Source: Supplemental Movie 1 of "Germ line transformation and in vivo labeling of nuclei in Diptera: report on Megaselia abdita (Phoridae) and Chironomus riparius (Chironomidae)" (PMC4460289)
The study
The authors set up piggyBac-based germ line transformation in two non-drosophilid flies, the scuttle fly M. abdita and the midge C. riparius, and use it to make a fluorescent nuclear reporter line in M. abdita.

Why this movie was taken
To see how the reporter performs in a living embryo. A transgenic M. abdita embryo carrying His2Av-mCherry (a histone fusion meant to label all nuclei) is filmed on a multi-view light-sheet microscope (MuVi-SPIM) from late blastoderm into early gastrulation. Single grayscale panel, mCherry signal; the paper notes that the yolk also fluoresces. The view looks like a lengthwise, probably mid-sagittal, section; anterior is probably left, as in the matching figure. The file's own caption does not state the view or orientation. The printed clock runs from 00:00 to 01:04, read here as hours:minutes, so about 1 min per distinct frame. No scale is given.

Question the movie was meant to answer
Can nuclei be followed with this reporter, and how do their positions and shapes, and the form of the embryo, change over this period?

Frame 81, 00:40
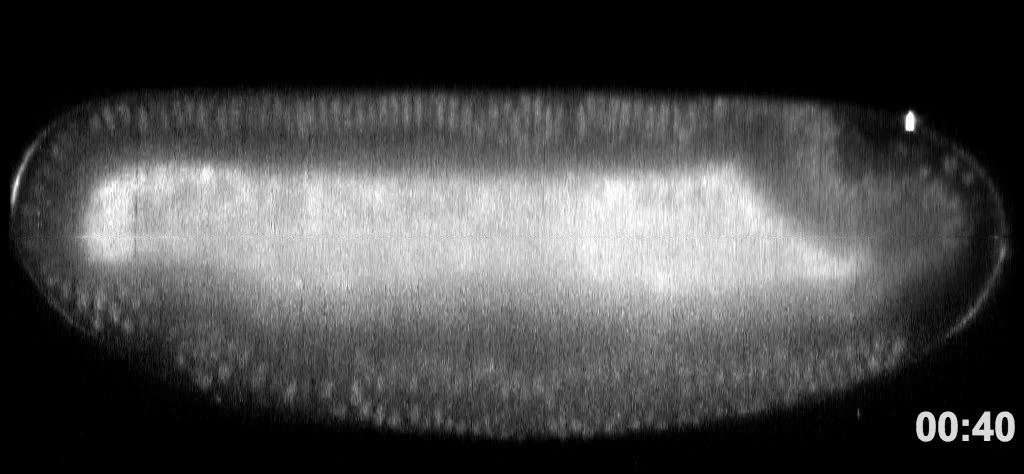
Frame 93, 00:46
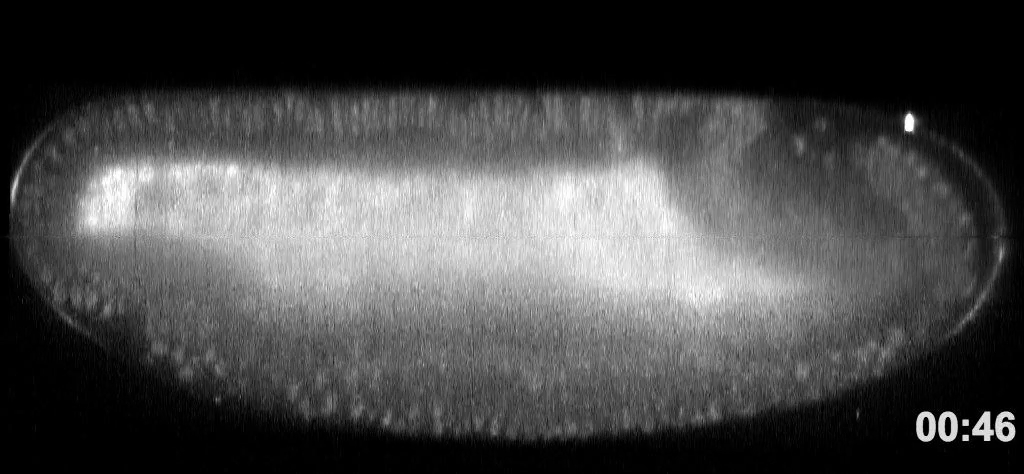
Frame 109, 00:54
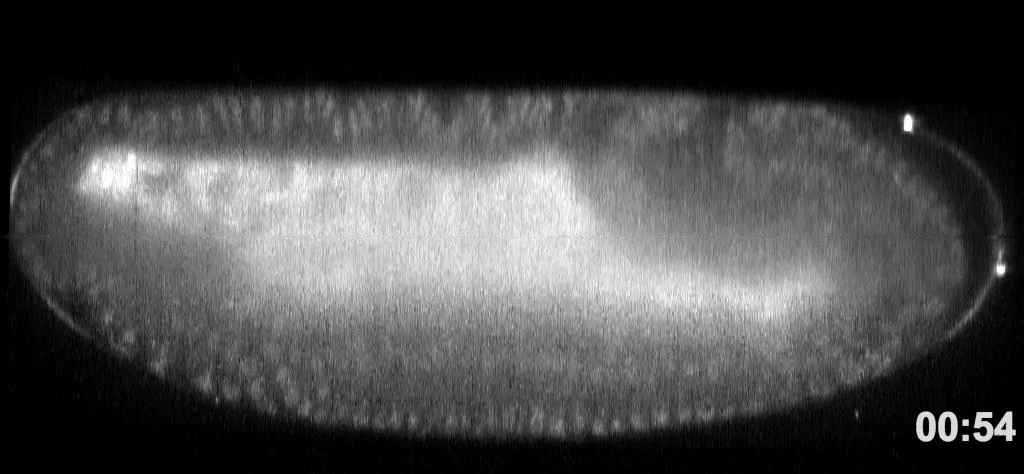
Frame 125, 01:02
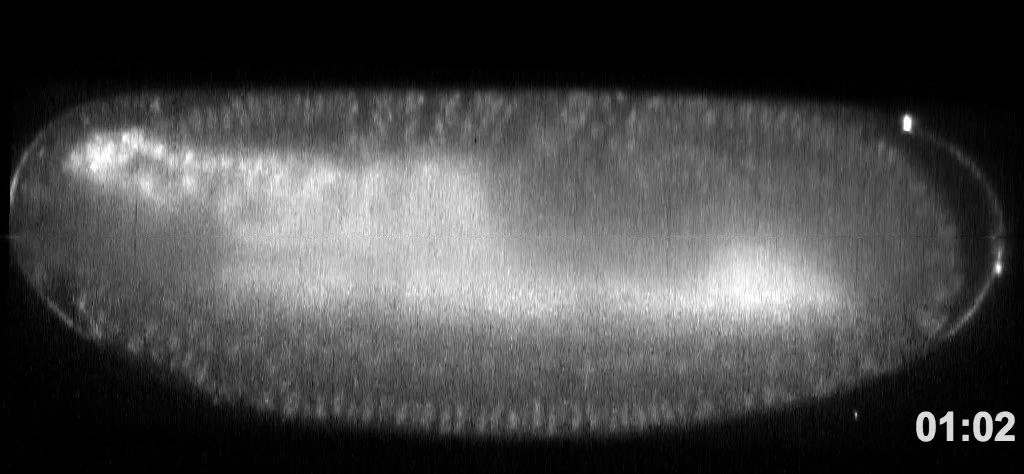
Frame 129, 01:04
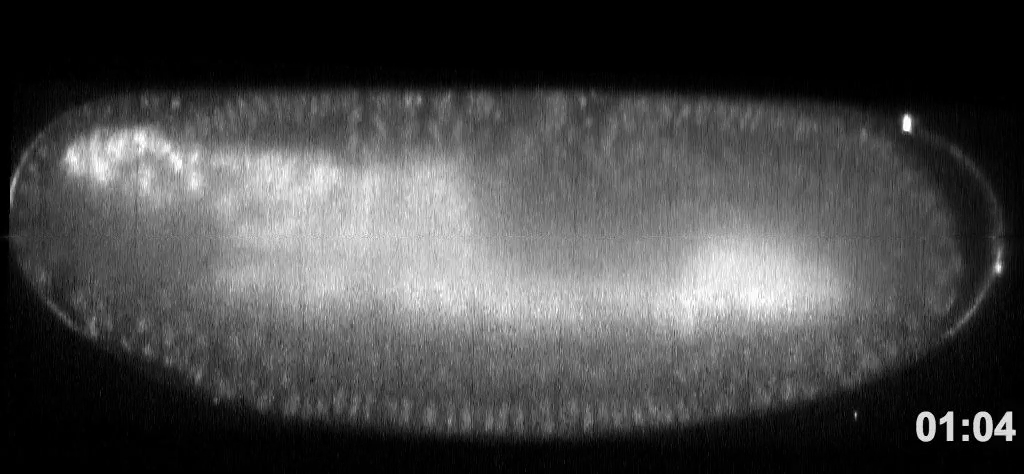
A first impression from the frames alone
Anterior yolk changes from smooth to coarse clumps with dim pockets, spreading from the head backward. Until about 00:38 the anterior yolk is fairly smooth. From 00:40 bright points line its dorsal rim, and from about 00:51 to 01:04 it breaks into bright clumps and dim pockets, strongest at the head tip and reaching back along the dorsal margin, while yolk near the pocket and the posterior mound stay smooth. The notes do not describe this. Candidate explanations: yolk reorganising into compartments, yolk nuclei and their cytoplasm gathering dorsally, cells entering the yolk, or compaction as the anterior yolk is squeezed into a wedge. The onset coincides with the section shift at 00:40, so better local resolution may contribute, but coarsening continues after it.

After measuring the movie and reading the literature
Front yolk turns lumpy as head reshapes
In one scuttle fly embryo the glowing yolk just behind the head tip becomes lumpier as the embryo reshapes, more than its rise toward the surface explains, but dim pockets were present from the start and the cause is untested.

What cannot be settled comes first. This is one embryo, with no unfused views, no unlabelled control and no membrane or DNA marker, so cause is untested. At the very tip, where clumps are most striking, yolk rises from about 72 to 33 px below the surface, and no earlier yolk there lies so shallow; tip coarsening cannot be separated from better visibility.

As the germband begins to extend, yolk under the head is pressed into a thin dorsal wedge. Contrast there roughly doubles (4.3% to 8.5%) while mid-yolk declines. An orthogonal section in Fig. 3D' shows mottling too, but also a clumpy patch in the posterior yolk arm.

Three parts of the first description change. The yolk was not smooth before: 23 dim pockets were segmented in frame 1, clearest at the posterior. Behind the tip, at x 160-280, coarsening begins before the 00:40 cut (3.02 to 3.71), though at x 100-160 it does not. And it does not simply spread from the head: it is first detected near x 190, and upper yolk drifts backward about 4 px per image, meeting forward-moving yolk near mid-embryo.

Over the whole movie texture is higher where yolk is shallower in five of five windows, but that link fails at the tip before the cut and is weak at x 160-250 after it. I therefore compared equal depths, masking a fixed dark seam. Texture rose more than 1.25-fold in 6 of 6 columns at x 160-260 (median 1.48), and in 0 of 21 columns behind them; at a coarser scale, in 6 of 6 and 5 of 21. Columns overlap, so these are not independent samples. The yolk edge also sharpened, which favours an optical change, but it sharpened as much in control yolk where texture hardly rose. Nuclei over x 160-250 did not stay sharper; at the tip they jumped at the cut.

My reading is that existing unevenness is moved, squeezed and better seen, plus a modest local coarsening behind the tip. Compaction or demixing is inference. Pockets show no bright core, but yolk nuclei dimmer than the glow would be missed. Histone on lipid droplets in Drosophila (PMC6089599) may explain why yolk glows, not why it coarsens.

The paper reports bright yolk and pictures the clumps but does not discuss them in the passages read; ESM 1 has nothing on it. My searches found no account of this change, within a limited literature. I rate it a modest result.

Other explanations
1. Purely optical (shoaling, thinner wedge, altered view weighting), about 0.22. For: edge sharpening in 5 of 5 windows, brightness change from frame 68, step and seam at 81, no depth match possible at the tip, x 100-160 rises only after the cut. Against: depth-matched rise 6 of 6 anterior versus 0 of 21 elsewhere (fine scale), equal edge sharpening in control yolk, nuclei above x 160-250 not lastingly sharper (8.3, 9.5, 6.8, 7.2 at frames 79, 81, 91, 101); at x 85-160 nuclear contrast did jump, 8.9 to 12.9, at the cut, which favours this rival there.
2. Active yolk reorganisation (energids, compartments), about 0.12. For: local depth-matched rise. Against: 7 of 7 early pockets and 2 of 3 late ones profiled are darkest at the centre, the third flat (156, 155), none with a bright core. A nucleus dimmer than yolk would be missed. No membrane or DNA label: untested.
3. Labelled cells entering the yolk, about 0.03. Against: clumps are far brighter (95th percentile 227-236) than dorsal cell nuclei (81-84). Not tracked in 3D: untested.
4. Relocation of His2Av-mCherry onto droplets, about 0.03. H2Av binds lipid droplets in Drosophila, but no gain or loss was detected by mid-cycle 14 (PMC6089599). Untested here.

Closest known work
Nearest opened: PMC4460289 (source) pictures the same clumps and pockets without comment. What is left as new is only the measured, depth-matched rise at x 160-260 in one embryo, its start before the cut, and the backward drift. PMC6231767 (opened at passages): same species, light-sheet and confocal, yolk sac membrane coupled to serosa; no yolk texture in passages read. PMC6089599 (opened at passages): Drosophila H2Av on lipid droplets, autofluorescent yolk particles; may explain yolk glow, not coarsening. PMC10449164 (opened at passages): droplet allocation at Drosophila cellularisation; earlier event. PMC3883658 (opened for 'yolk'): staging of M. abdita; nothing on texture found. PMC6952408 (search abstract only): sample optics limit light-sheet quality.

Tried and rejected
Cut at 00:40 as sole cause: rejected for x 160-280, which rises before it; not rejected for x 100-160. Depth as sole cause: rejected for x 160-260, untestable at x 100-140. Pixel noise: unlikely. Clipping: 2% or less. Thickness alone: correlates with texture only in the two front windows (-0.90, -0.60); thin posterior yolk is smooth here but lies deep. Horizontal ACF width narrowed in mid yolk too (110 to 22 px against 82 to 22 in front), so not used as evidence. Bright-blob sizes merged (18-43 px), not used. Slope-based depth adjustment is an assumption; at x 90, 110, 290 and 350 it gave no sustained rise although raw texture did.

